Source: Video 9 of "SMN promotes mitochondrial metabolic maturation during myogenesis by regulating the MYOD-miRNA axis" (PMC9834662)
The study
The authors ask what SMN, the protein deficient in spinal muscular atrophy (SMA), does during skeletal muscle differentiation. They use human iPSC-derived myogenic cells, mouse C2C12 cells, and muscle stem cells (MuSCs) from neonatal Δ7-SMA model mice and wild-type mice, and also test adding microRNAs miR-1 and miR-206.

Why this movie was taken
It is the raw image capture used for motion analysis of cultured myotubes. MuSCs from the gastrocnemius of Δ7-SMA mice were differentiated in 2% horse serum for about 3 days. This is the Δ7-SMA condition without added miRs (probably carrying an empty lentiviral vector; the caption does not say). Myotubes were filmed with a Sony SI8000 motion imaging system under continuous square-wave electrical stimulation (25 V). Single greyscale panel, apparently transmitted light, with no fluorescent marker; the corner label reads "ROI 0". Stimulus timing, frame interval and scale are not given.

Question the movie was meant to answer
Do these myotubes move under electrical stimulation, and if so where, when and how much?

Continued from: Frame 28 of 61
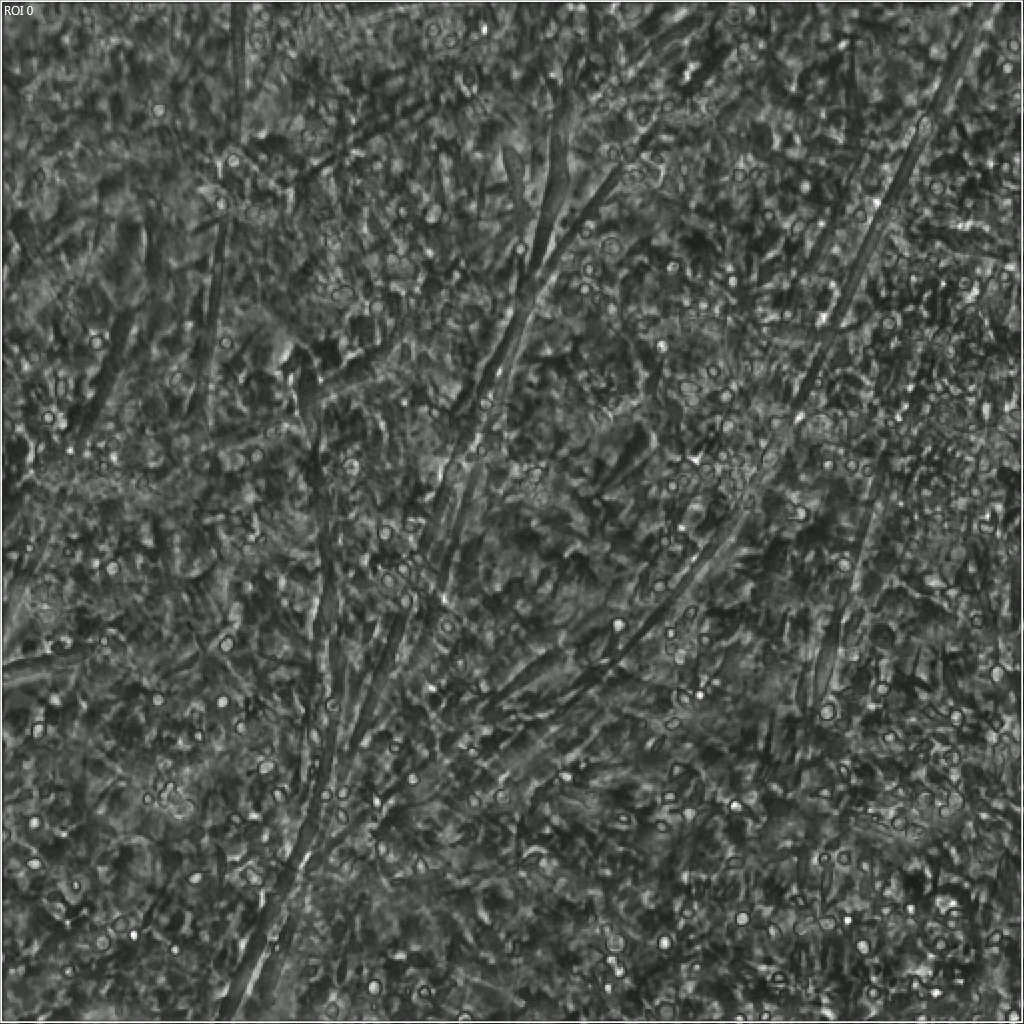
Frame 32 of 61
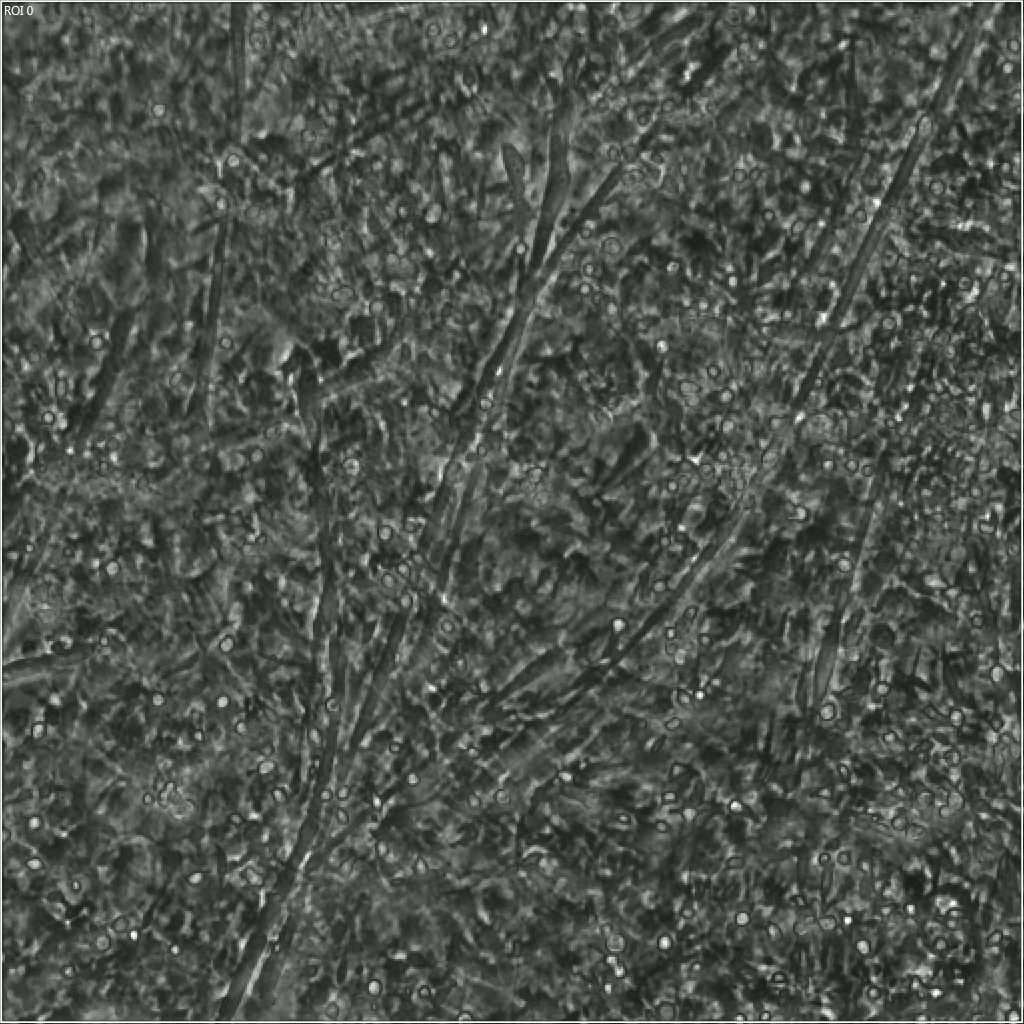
The Δ7-SMA myotubes finish relaxing from their second contraction as the recording passes its midpoint. The fork arms and the bend of the long tube come most of the way back by frame 30, and the leftmost arm looks crisper because its tip has returned to its outer position. The junction and the stem below it trail behind and are still settling at frame 32.

The tubes return close to their starting length for the second time, so the contractions leave no contracture or detachment. The later return of the junction may reflect slower relaxation in the stem, or simply recoil that depends on the slack of several joined tubes.

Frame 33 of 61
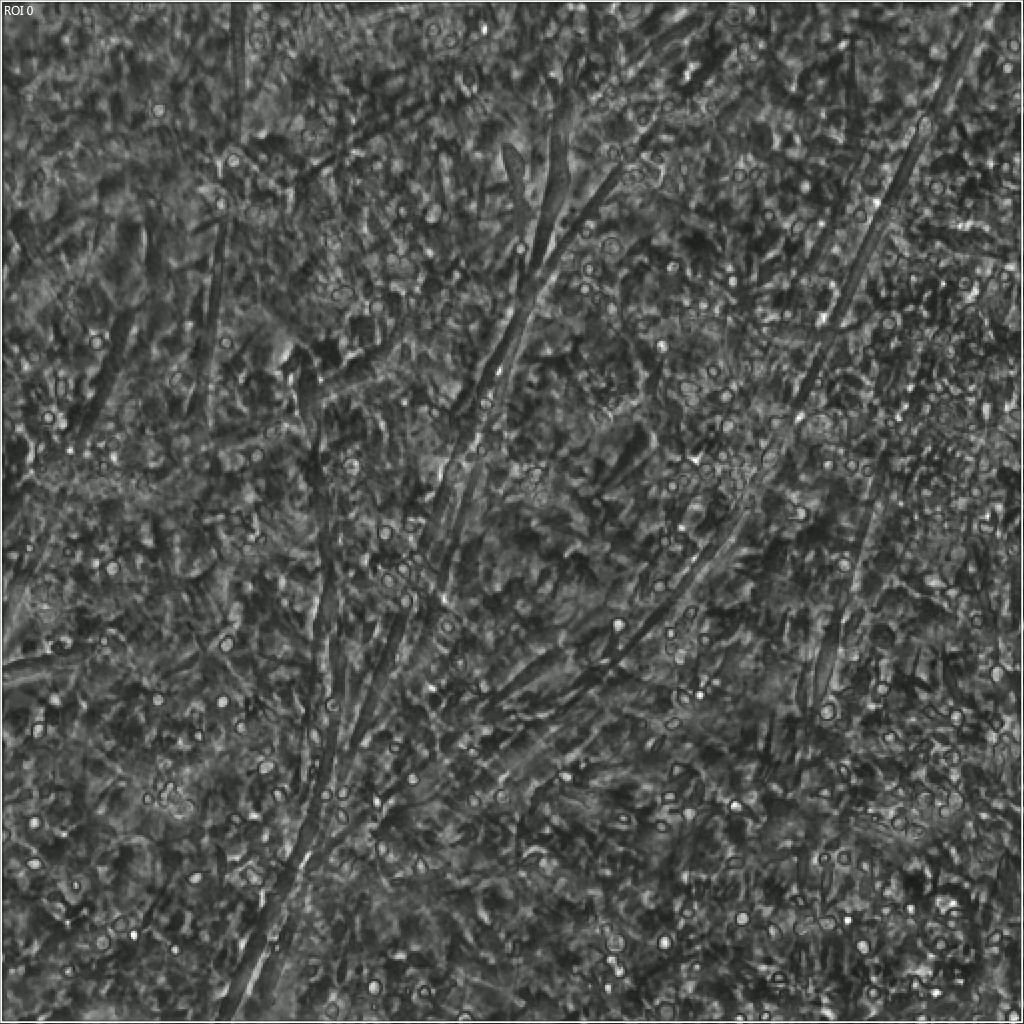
The Δ7-SMA myotubes lie near rest across this frame step, with the fork junction still creeping the last small distance back. In the part of the culture away from the main fork, the short thick tube and the thin straight tube near it keep their outlines.

These shorter tubes also stayed still while the fork and long tube contracted twice, so the response is patchy. They may not have assembled enough contractile machinery, may not have reached threshold in the field, or may be too firmly attached to move. Transmitted light cannot separate these, but tubes in one dish clearly differ in how much they move.

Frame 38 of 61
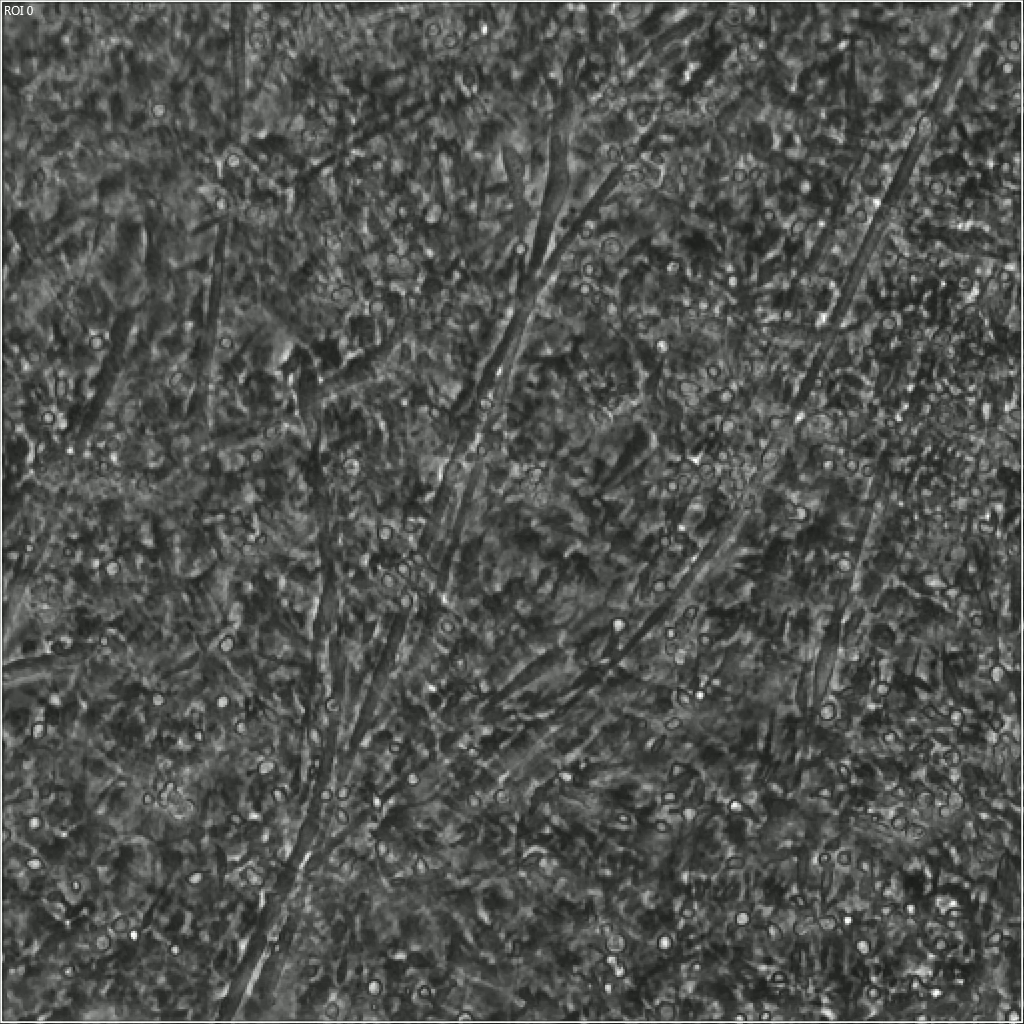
The Δ7-SMA myotubes rest through frame 37 and then contract a third time at frame 38. The fork arms and the leftmost tip are pulled toward the junction, the base of the bundle shifts along its axis, and the bend of the long tube moves sideways, so the tip's softening is again retraction.

This onset comes about 16 frames after the second, which itself came about 17 after the first. So regular an interval, shared by separate tubes, is what pacing predicts; spontaneous twitches of unconnected tubes would not be expected to keep step. The tubes had relaxed almost fully first, so these are separate twitches and not a fused tetanus.

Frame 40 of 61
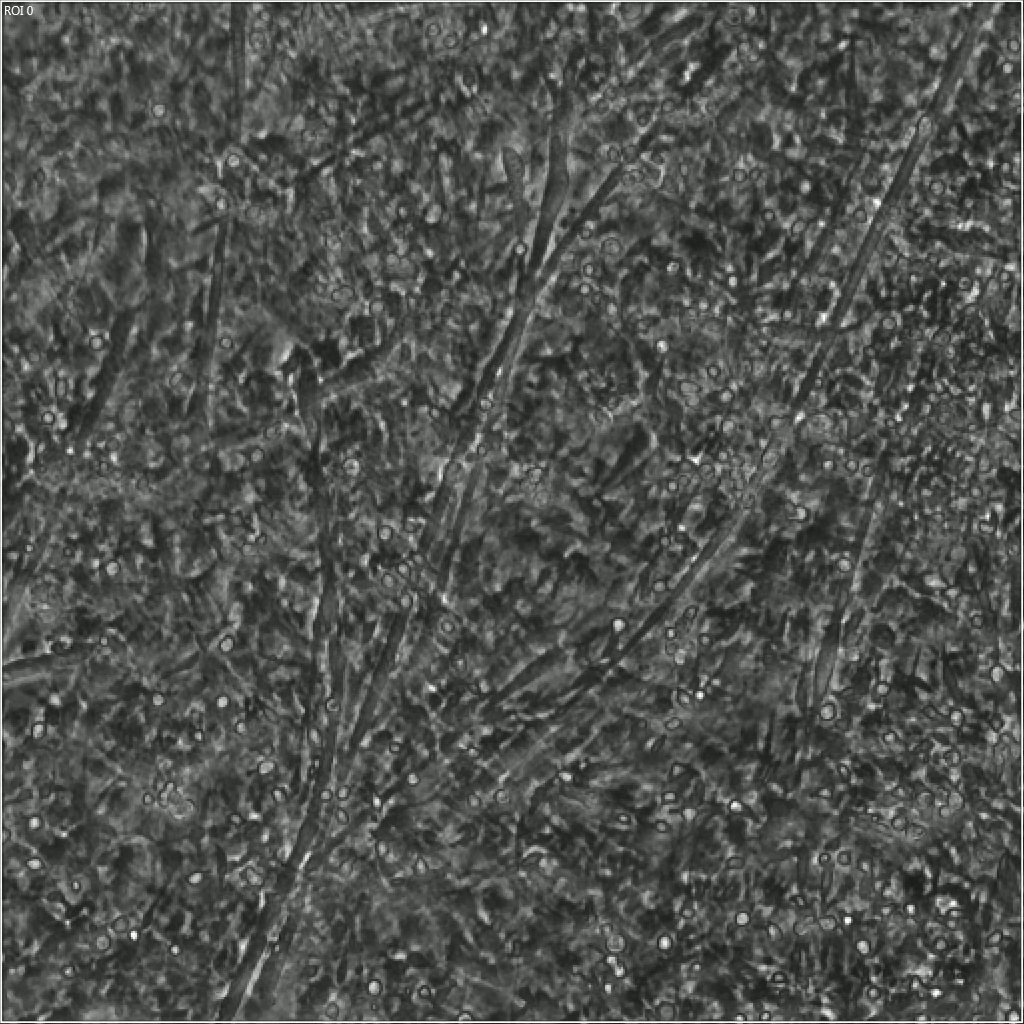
The Δ7-SMA myotubes reach the peak of their third contraction by frame 39 and hold it at frame 40. The fork arms are drawn in by about as much as in the two earlier contractions, the junction has slid down the bundle, and the bend of the long tube is again displaced sideways.

The similar size of three successive contractions means that neither fatigue nor build-up is visible over this span. The calcium store and energy supply probably recover enough between events to repeat the same small pull. Even so, the tubes move by less than about a tenth of their width, which could mean weak force, firm attachment or both.

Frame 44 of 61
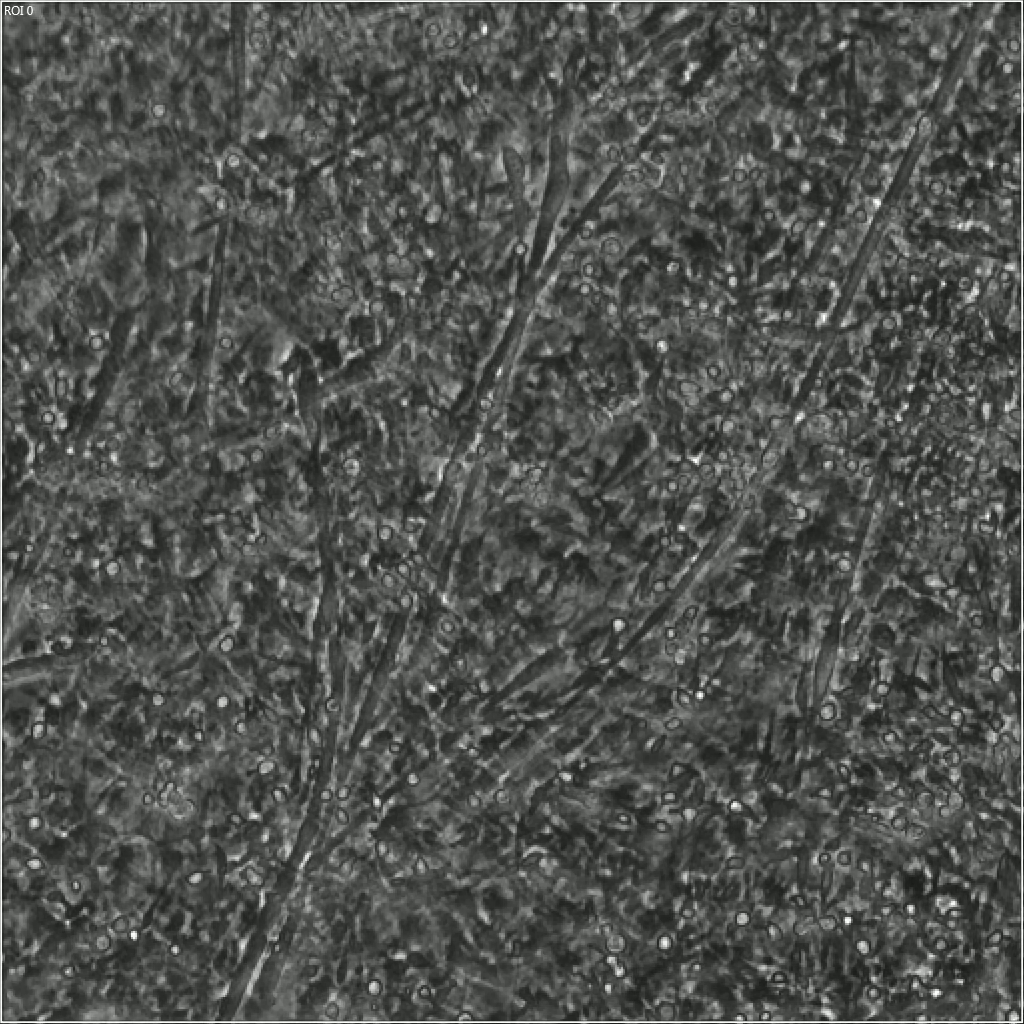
The Δ7-SMA myotubes hold their third contraction briefly and then begin to relax. From about frame 43 the fork arms slide outward and the bend of the long tube swings back, and by frame 44 each has recovered about a third of its travel. The base of the bundle has recovered more, while the junction has hardly moved.

The fall is again slower than the rise. Cultured myotubes can also contract without stimulation; on day 5 of one C2C12 study only a few did so (PMC3534077). Here separate tubes have moved together at regular intervals, which makes uncoordinated spontaneous activity an unlikely explanation, although the pulses themselves are not recorded.

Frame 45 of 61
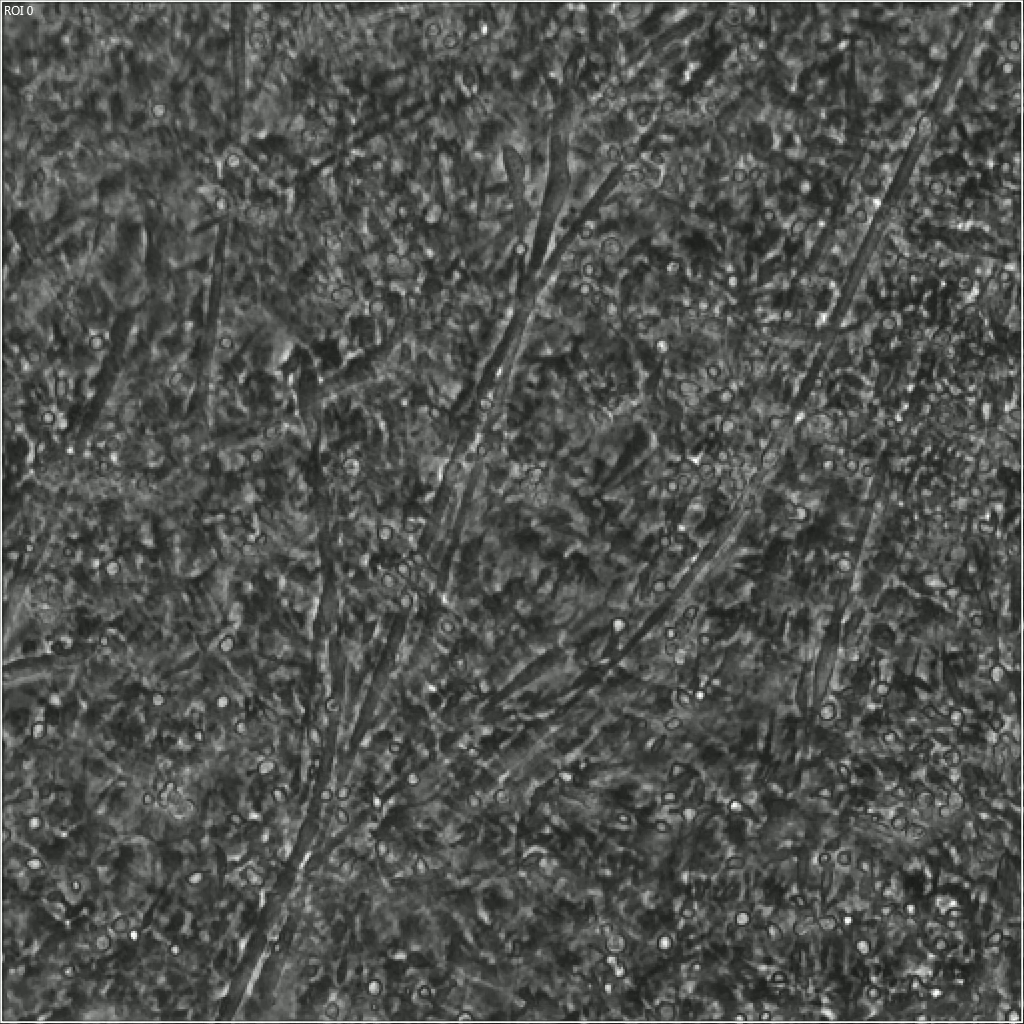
The Δ7-SMA myotubes continue to relax from their third contraction. In this frame the fork arms and the leftmost tip move farther out from the junction and the bend of the long tube comes back a little more.

The layer between the fork and the long tube stays almost still, although cells and bodies touching the fork are carried slightly with it. The force is therefore absorbed close to the tubes that make it, which suggests either weak contraction or a compliant layer that does not pass strain far.

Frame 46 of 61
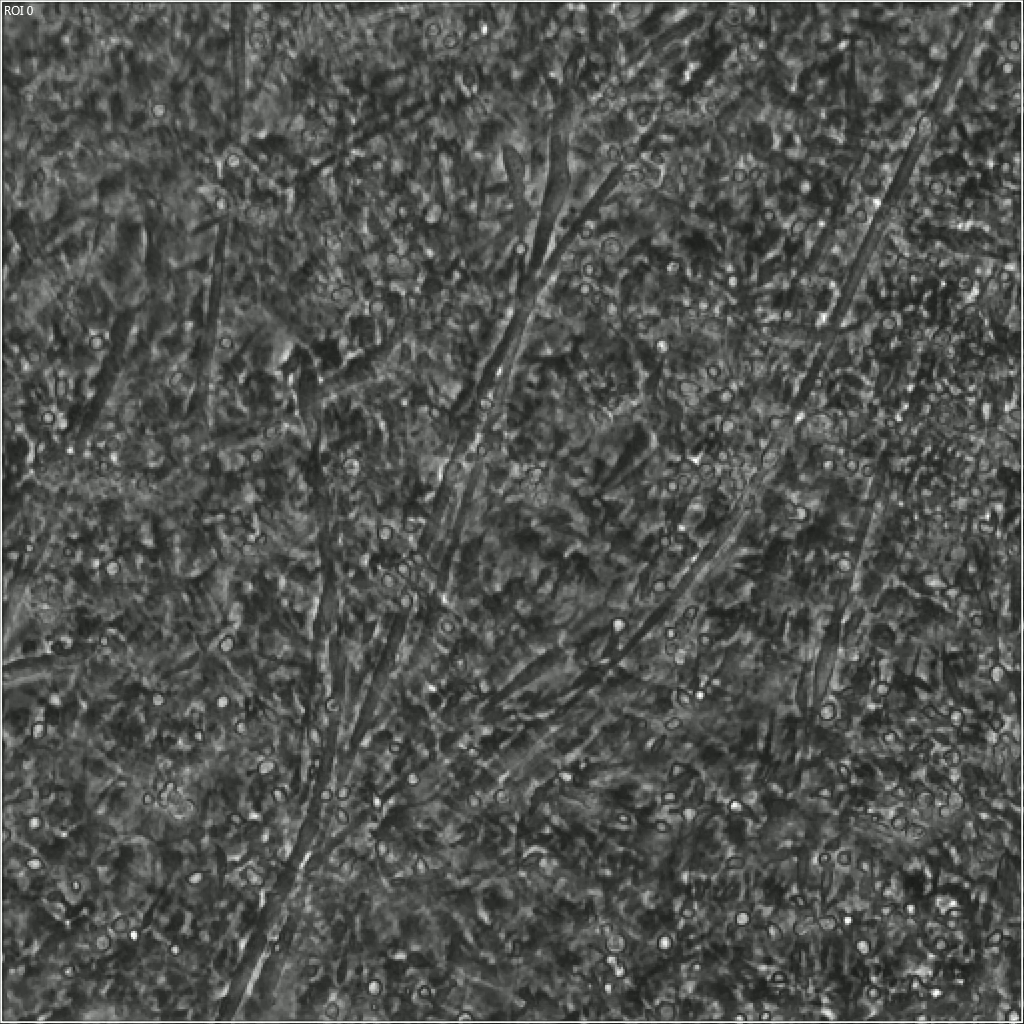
The Δ7-SMA myotubes are in the late part of their third relaxation. The fork junction now recoils up the bundle, a few frames after the arms did, and the bend of the long tube has come most of the way back.

The long tube's bend is informative because a tube pulling between two anchored ends tends to straighten such a bend, moving its middle sideways even if the ends hold firm. During the contraction the bend did shift toward a straighter course, and it is now regaining its curve. This supports active tension in that tube, and not only passive drag from the fork, since the layer between them hardly moves.

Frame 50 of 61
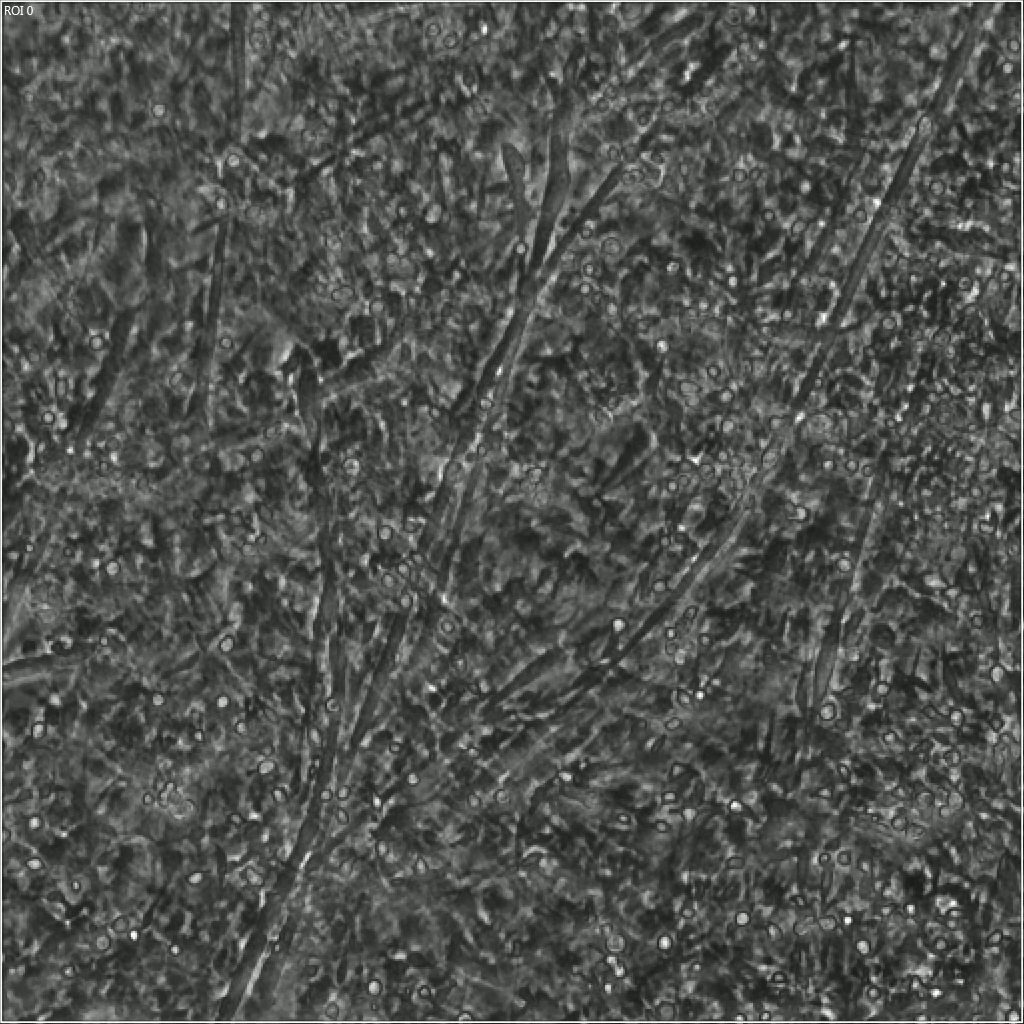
The Δ7-SMA myotubes complete their third relaxation and return close to rest. The leftmost tip, the base of the bundle and the bend of the long tube are back near their starting positions by frame 50; the fork junction and the middle and right arms keep only a small residue.

The junction is a sensitive place to look, because arms that pull together along the bundle must slide it toward the stem. It has moved that way with the arms and then recoiled, so it is not rigidly fixed to the layer. The small residue may mean slightly incomplete relaxation or a slow settling of the layer, but it is too small to call contracture.

